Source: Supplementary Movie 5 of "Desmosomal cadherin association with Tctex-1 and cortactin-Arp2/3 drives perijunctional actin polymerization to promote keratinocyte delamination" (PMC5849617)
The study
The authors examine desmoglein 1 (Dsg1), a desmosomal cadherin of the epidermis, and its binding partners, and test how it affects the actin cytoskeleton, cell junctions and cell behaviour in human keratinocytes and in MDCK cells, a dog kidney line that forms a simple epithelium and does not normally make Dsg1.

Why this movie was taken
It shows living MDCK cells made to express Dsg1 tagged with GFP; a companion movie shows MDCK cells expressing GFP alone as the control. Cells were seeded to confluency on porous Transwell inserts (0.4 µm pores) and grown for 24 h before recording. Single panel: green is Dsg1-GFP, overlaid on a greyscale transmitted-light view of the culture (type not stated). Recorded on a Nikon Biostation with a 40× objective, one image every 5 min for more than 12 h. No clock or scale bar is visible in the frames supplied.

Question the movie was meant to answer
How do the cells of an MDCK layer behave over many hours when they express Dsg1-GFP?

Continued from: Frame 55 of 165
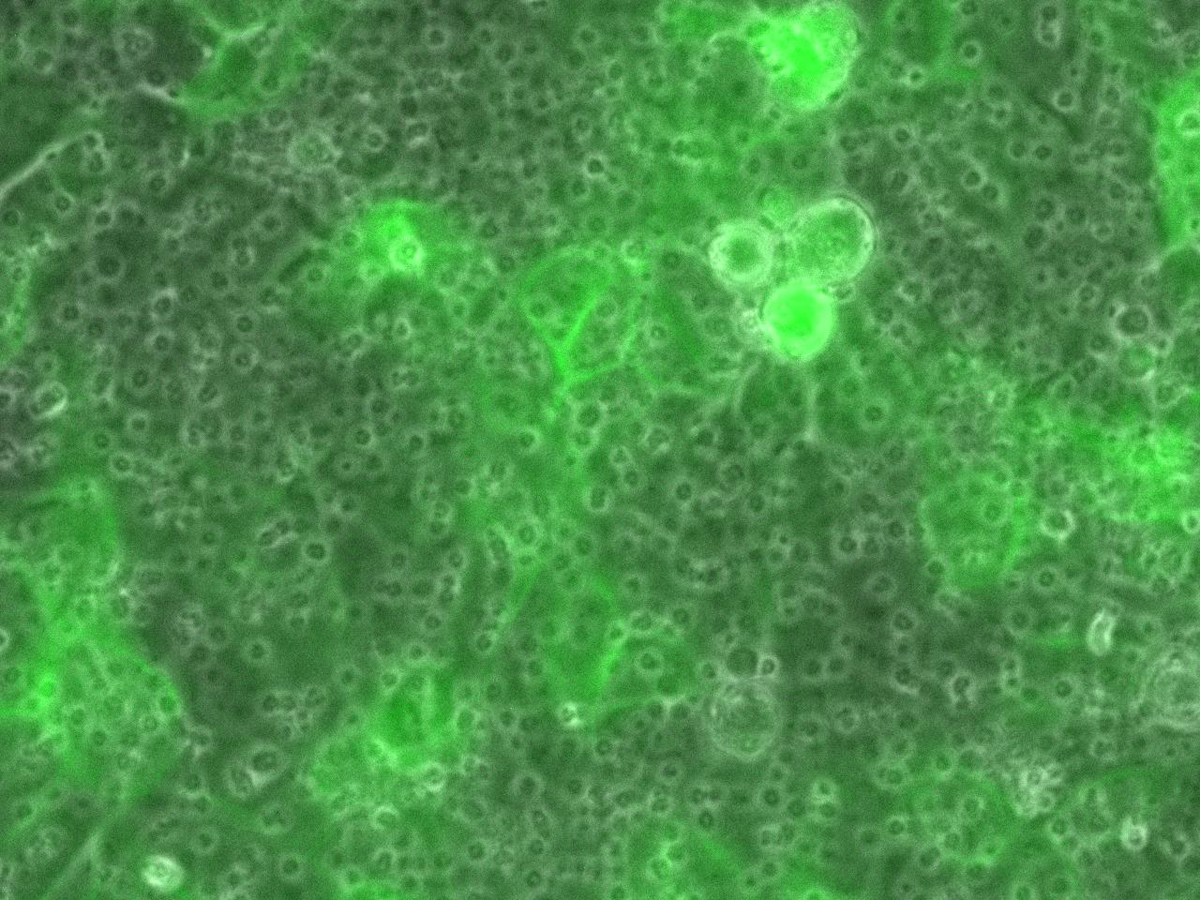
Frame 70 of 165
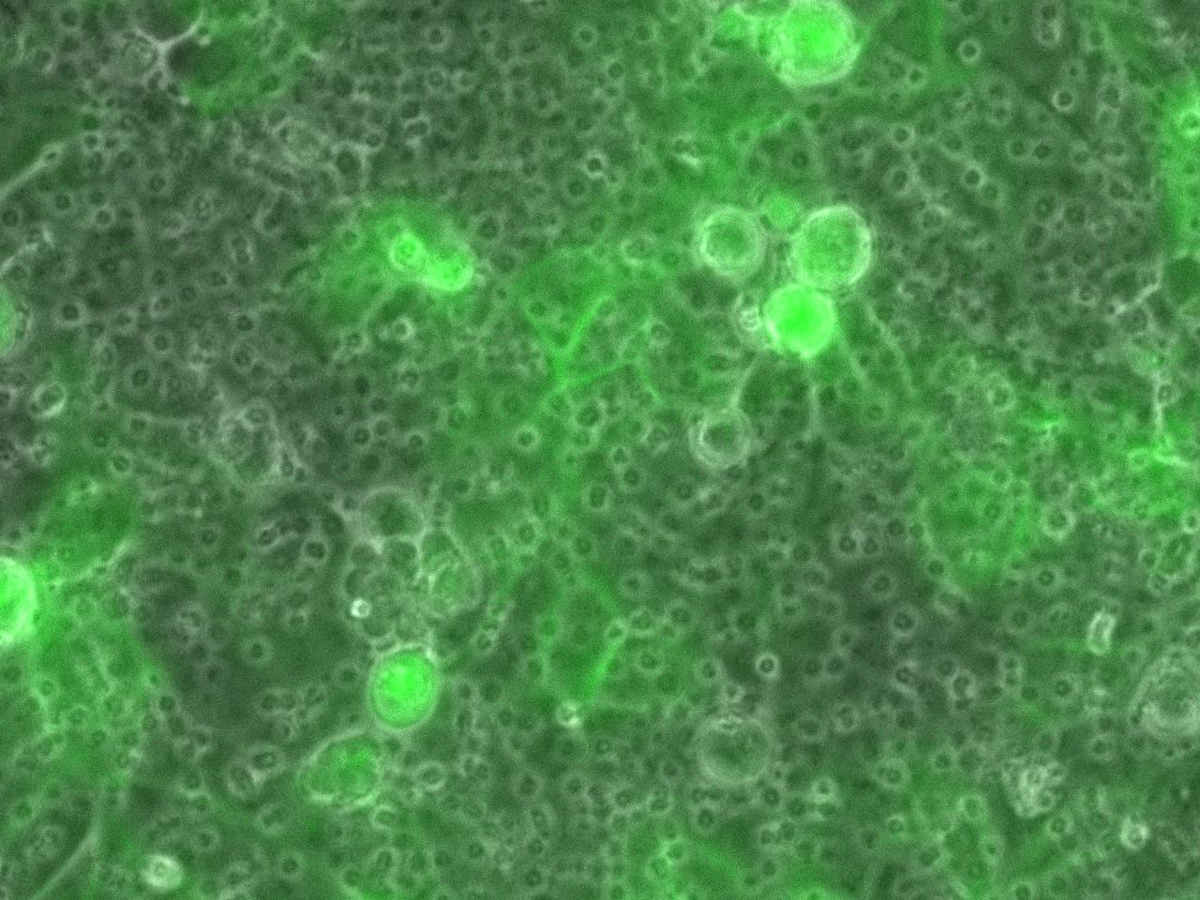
Cell departure is spreading to new sites. The lower-left expressing cell confirms its early contraction: by frame 57 it is a lobed, refractile mass, by frame 60 it is drawn out, and by frame 63 it is a smooth sphere beside a smaller labelled body. The cell above the rounded group takes longer, staying lobed through frame 67 before becoming spherical by frame 70. A strong expresser at the field edge gathers into a sphere between frames 61 and 66, and the dimmer neighbour of the bright cell balls up by frame 66. These cells probably bleb under actomyosin pressure, then settle into an even cortex as adhesion is lost.

Weakly labelled neighbours start before the lower-left cell has finished: a taut strand marks one by frame 58, an oval outline by frame 62, and a pale mesh of borders by frames 64–65, replaced by rounded, bleb-like bodies. Shared tension may link them, but apoptosis is possible, and strong Dsg1 expression seems unnecessary. From about frame 66, labelled cells below the central cluster begin to extend toward this site, as closure of the sheet would require.

The curved border beneath the Dsg1-rich sphere leads to a new round body by frame 60, so it probably marked another retracting cell. The central pair keeps its junction.

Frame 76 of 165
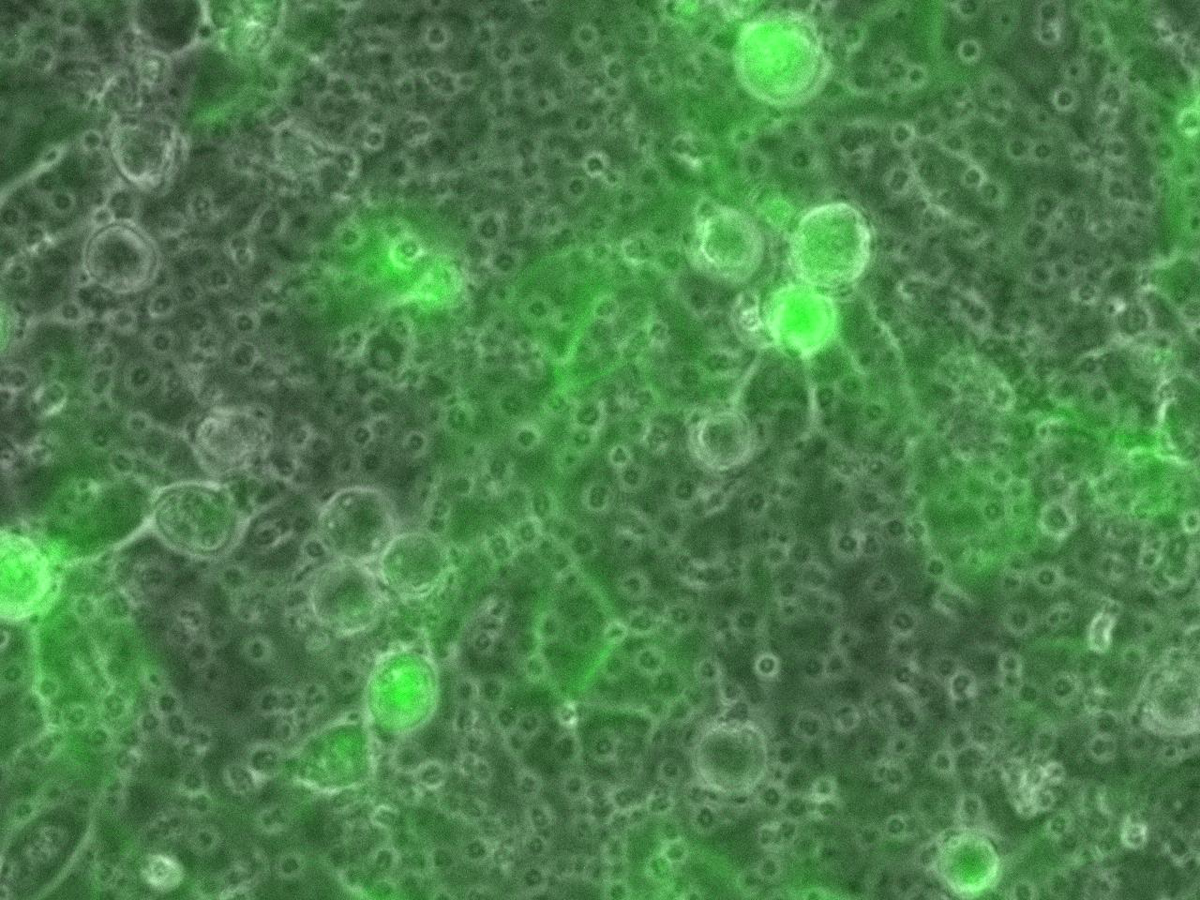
Rounding is now spreading as a local wave among weakly labelled cells. Beside the lower-left sphere, the cells' bleb-like lobes swell and merge by frame 73, then settle into three smooth spheres by frames 75–76. Each is about as large as the other rounded cells, so I would now read most of those "blebs" as whole cells coming apart, though large blebs from fewer cells remain possible. Meanwhile, labelled cells below the central cluster reach farther toward this site, and Dsg1-GFP there rises well above the field's general level, so neighbours are probably spreading into the vacated space beneath the spheres; label in the spheres themselves could contribute.

Next to them, another cell gains an outline at frame 74 and contracts into an oval within 10 minutes, still tied by a taut strand to the bright cell at the field edge. Such strands are probably retraction fibres or surviving junctions under actomyosin tension.

Further cells round in the upper left, and a Dsg1-rich one appears toward the lower right at frame 74, so departure is both clustered and scattered. Faint labelling in many of these cells weakens a simple link to each cell's own Dsg1 level; neighbour effects, apoptosis or imaging stress could contribute. The central pair stays flat and its border keeps its contrast; it only looks fainter because the whole field dims.

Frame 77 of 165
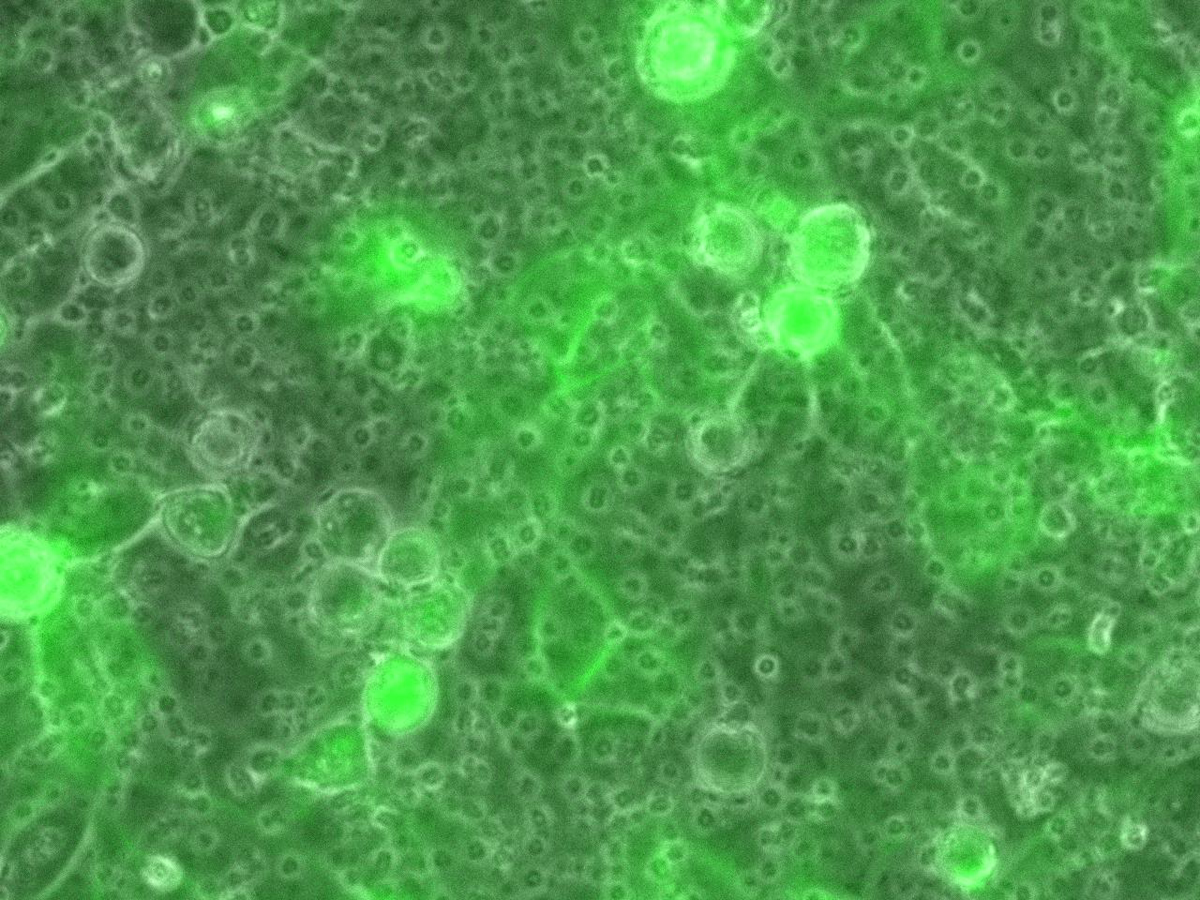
At least one rounded cell now seems to have lost its anchorage. The large Dsg1-rich sphere above the rounded group shifts by about its own diameter in one 5-minute step, while the neighbouring spheres and their strands stay put. This is faster than MDCK cells usually crawl, and it shows no leading edge, so it is probably drifting or rolling above the sheet. That would be the first direct sign of detachment here, unless a similar cell has replaced it.

The lower-left cluster gains a fourth, moderately labelled sphere between the earlier three and the Dsg1-rich one. It may have rounded in place after its neighbours contracted, but no intermediate contraction is seen, so a loose cell could have lodged there. Next to them, the strand-bound oval becomes more angular, as expected for a cell still under tension at its attachments.

The central pair keeps its junction. Its border looks brighter only because the whole field brightens in this step; relative to its surroundings, it gains no Dsg1.

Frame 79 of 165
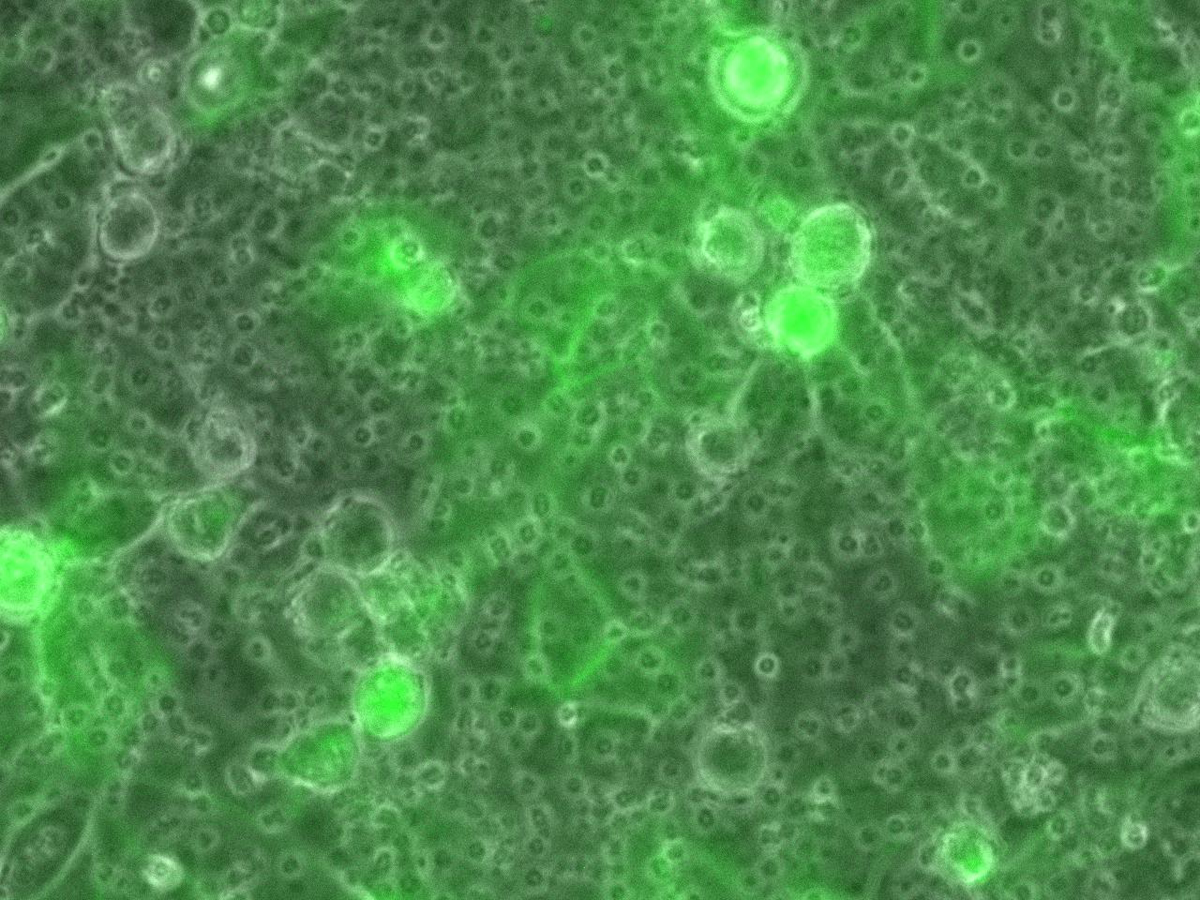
The rounded cells are still mechanically unsettled. In the lower-left cluster, two moderately labelled spheres lose their smooth outlines within 5 minutes and become a flattened-looking, granular, lobed mass by frame 79, while the two paler spheres beside them persist. Renewed blebbing or membrane rupture in dying cells would fit, but partial respreading or a height change is possible. A smooth sphere is therefore not a stable endpoint, as I had implied. The angular Dsg1-expressing cell below draws into a compact oval against the Dsg1-rich sphere, so contraction continues there.

The large loose sphere swings back the way it came by more than its own diameter at frame 78, overshooting its position before the earlier jump, then moves about half a diameter the other way by frame 79. Reversal at this speed fits passive movement above the sheet, free or on a slack tether, better than crawling.

In the upper left, a faintly labelled cell gains a rounded outline as a neighbouring sphere shifts toward it, extending rounding among weak expressers. The central pair holds its junction.

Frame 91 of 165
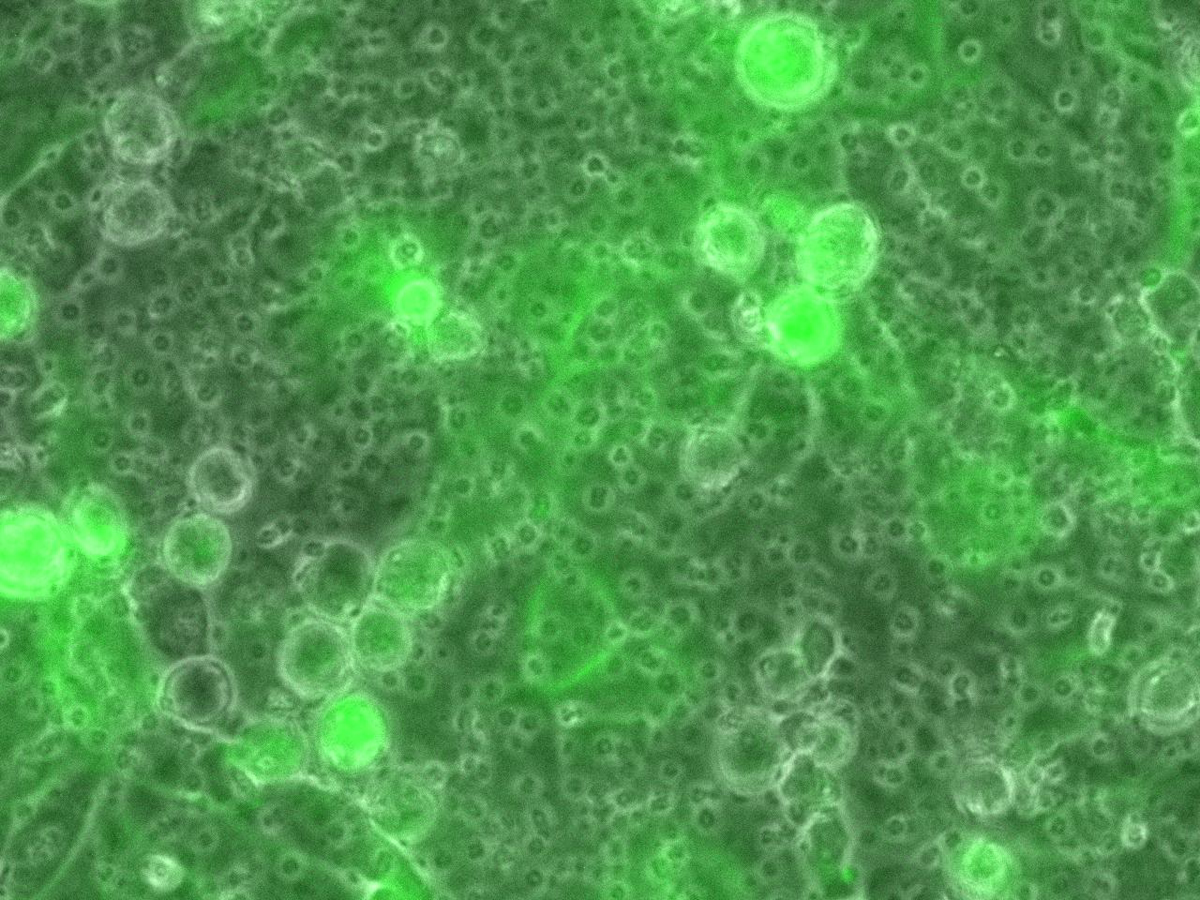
Rounding now recruits cells around the lower-left cluster, each through the same sequence: edges retract, strands tighten, and the body becomes spherical. The strand-bound oval is a smooth sphere by frame 85, its tether to the edge cell no longer visible. Beside that edge cell, a diffuse Dsg1-GFP patch has gathered into a bright round body. Between them, a cell with little visible Dsg1-GFP emerges from a dark area as a tapered body at frame 85 and rounds up within 30 minutes. At least some dark areas therefore hold cells rather than bare filter, and strong expression in the cell itself isn't required. Lost neighbour support or shared stress could spread the contraction.

The granular mass resolves by frame 91 into two smooth spheres, so my rupture suggestion was probably wrong; reversible blebbing, driven by actomyosin pressure and cortical repair, fits better.

Near the lower right, the lone weakly labelled sphere gains one companion by frame 83 and several by frame 91. The central pair keeps its shared border, but the outer outline of the cell facing the bright cell blurs and it looks more spread, so the sheet comes apart in patches while even its stable cells reshape.

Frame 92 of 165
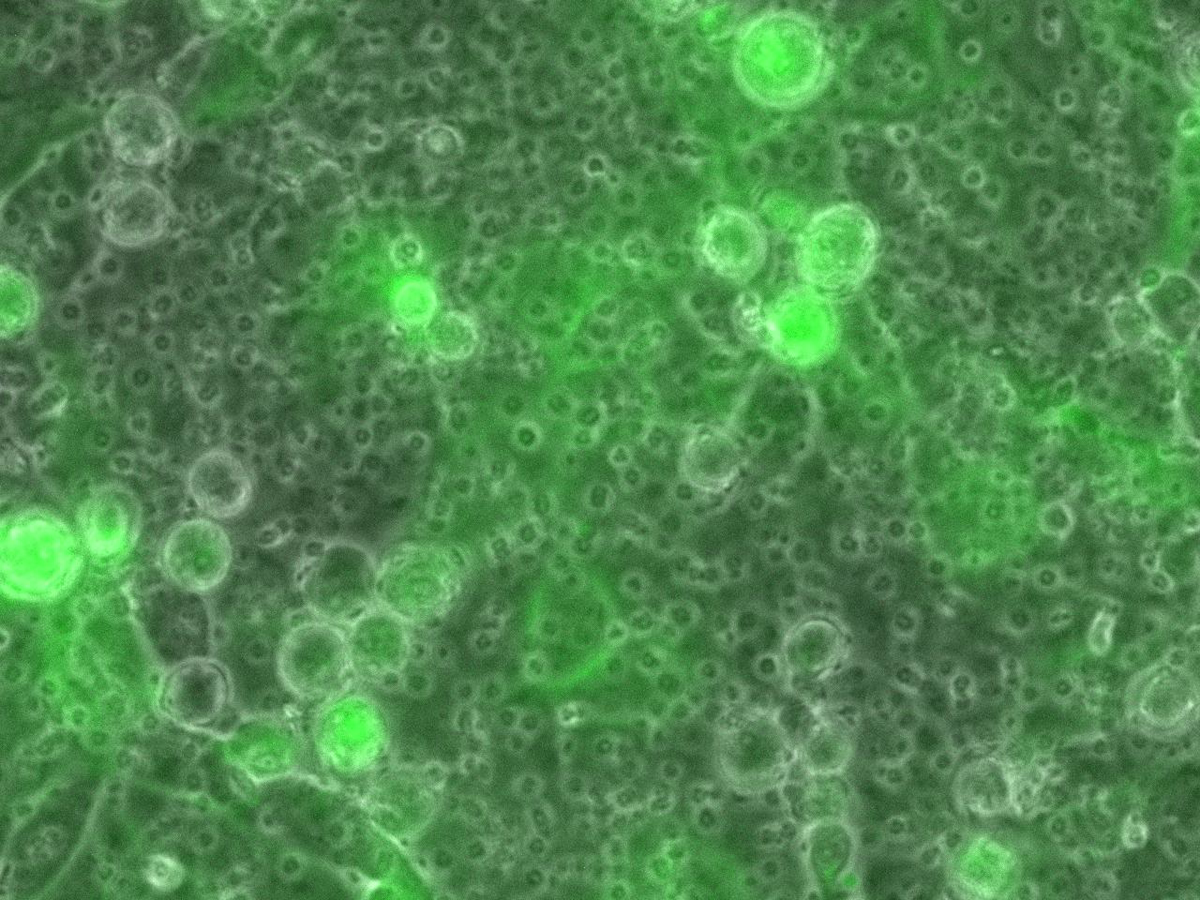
Rounding cells are settling from lobed into spherical shapes, and the sheet around them hardly changes. In the lower-right group, two adjoining lobes give way to one smooth sphere within this 5-minute step, so they were probably one blebbing cell whose cortex pulled the bleb back in, although a second cell slipping out of view is possible. Below it, another weakly labelled cell gains a cleaner, rounded outline. Likewise, the tapered cell beside the compact Dsg1-rich body toward the upper left becomes a small sphere, as expected once cortical tension outweighs its remaining attachments.

In the lower-left cluster, the cells keep their places. One moderately labelled sphere gains several blurred rims, and the round body beside the edge cell looks more oval; renewed blebbing or a slight change in height could explain either.

The central pair stays flat and keeps its shared border. Its three-way meeting point is fainter, but similar fading reversed before, so this isn't evidence of junction loss.

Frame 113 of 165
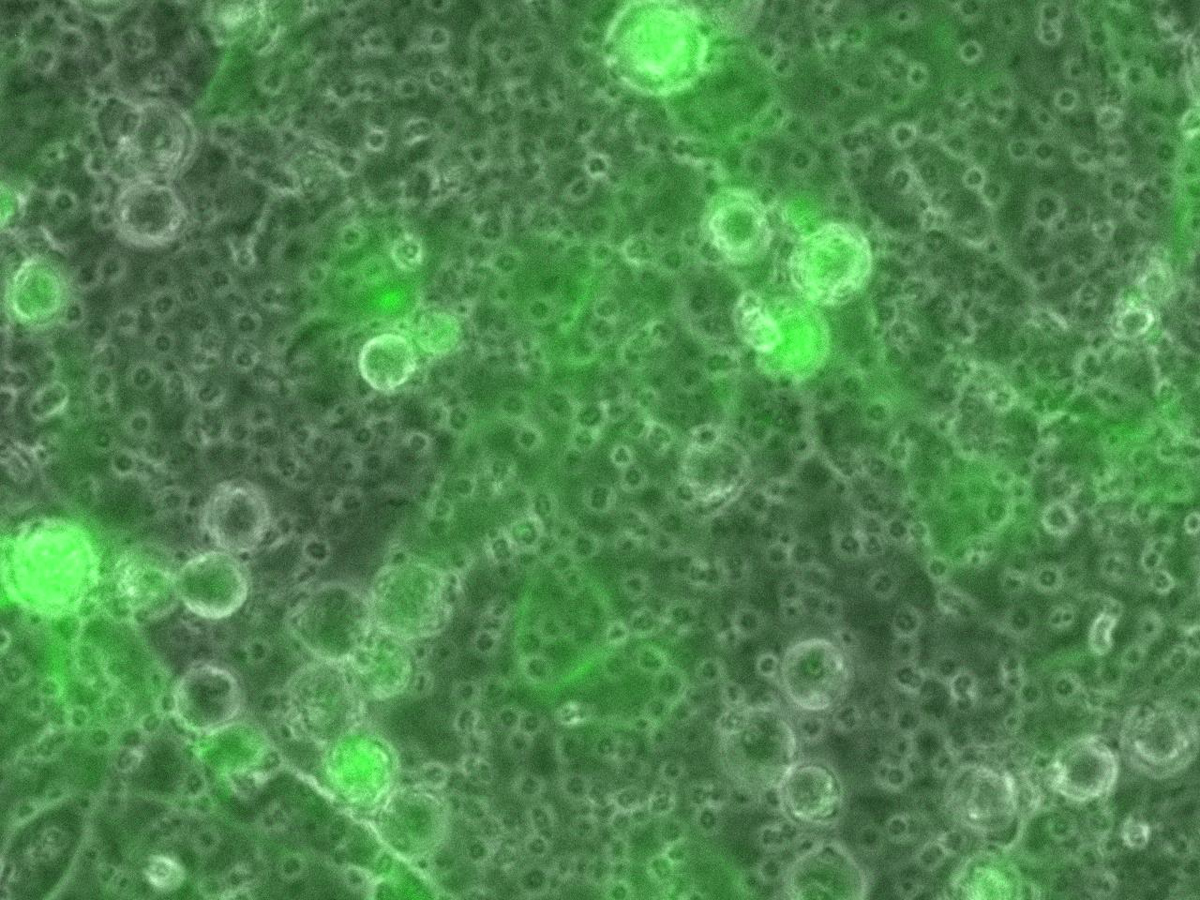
The layer keeps losing cells in patches, and some departed cells now look less intact. In the lower-right group, a weakly labelled cell shows its edges as two taut strands at frame 94; these become beaded by frame 99, with a small round outline among them, and by frame 103 a new sphere sits between two earlier ones. Retraction thus takes about 45 minutes here, probably as actomyosin overcomes the last adhesions.

The body beside the lower-left Dsg1-rich sphere turns granular and lobed by about frame 103 and stays so, and two spheres in the nearby cluster follow. Recovery isn't seen in this interval, so degeneration after lost attachment is plausible, though prolonged blebbing remains possible.

Toward the upper left, the Dsg1-rich sphere and its partner swing around each other by frame 99, uncovering a diffuse Dsg1 patch. The bright cell has lain spread there since the start, so the sphere probably sat over it and looks dimmer now that it has moved off. The loose sphere drifts slowly. The central pair stays unrounded and keeps its shared border, but the labelled outer outline of the cell facing the bright cell is no longer visible, through lost contact, spreading or focus.

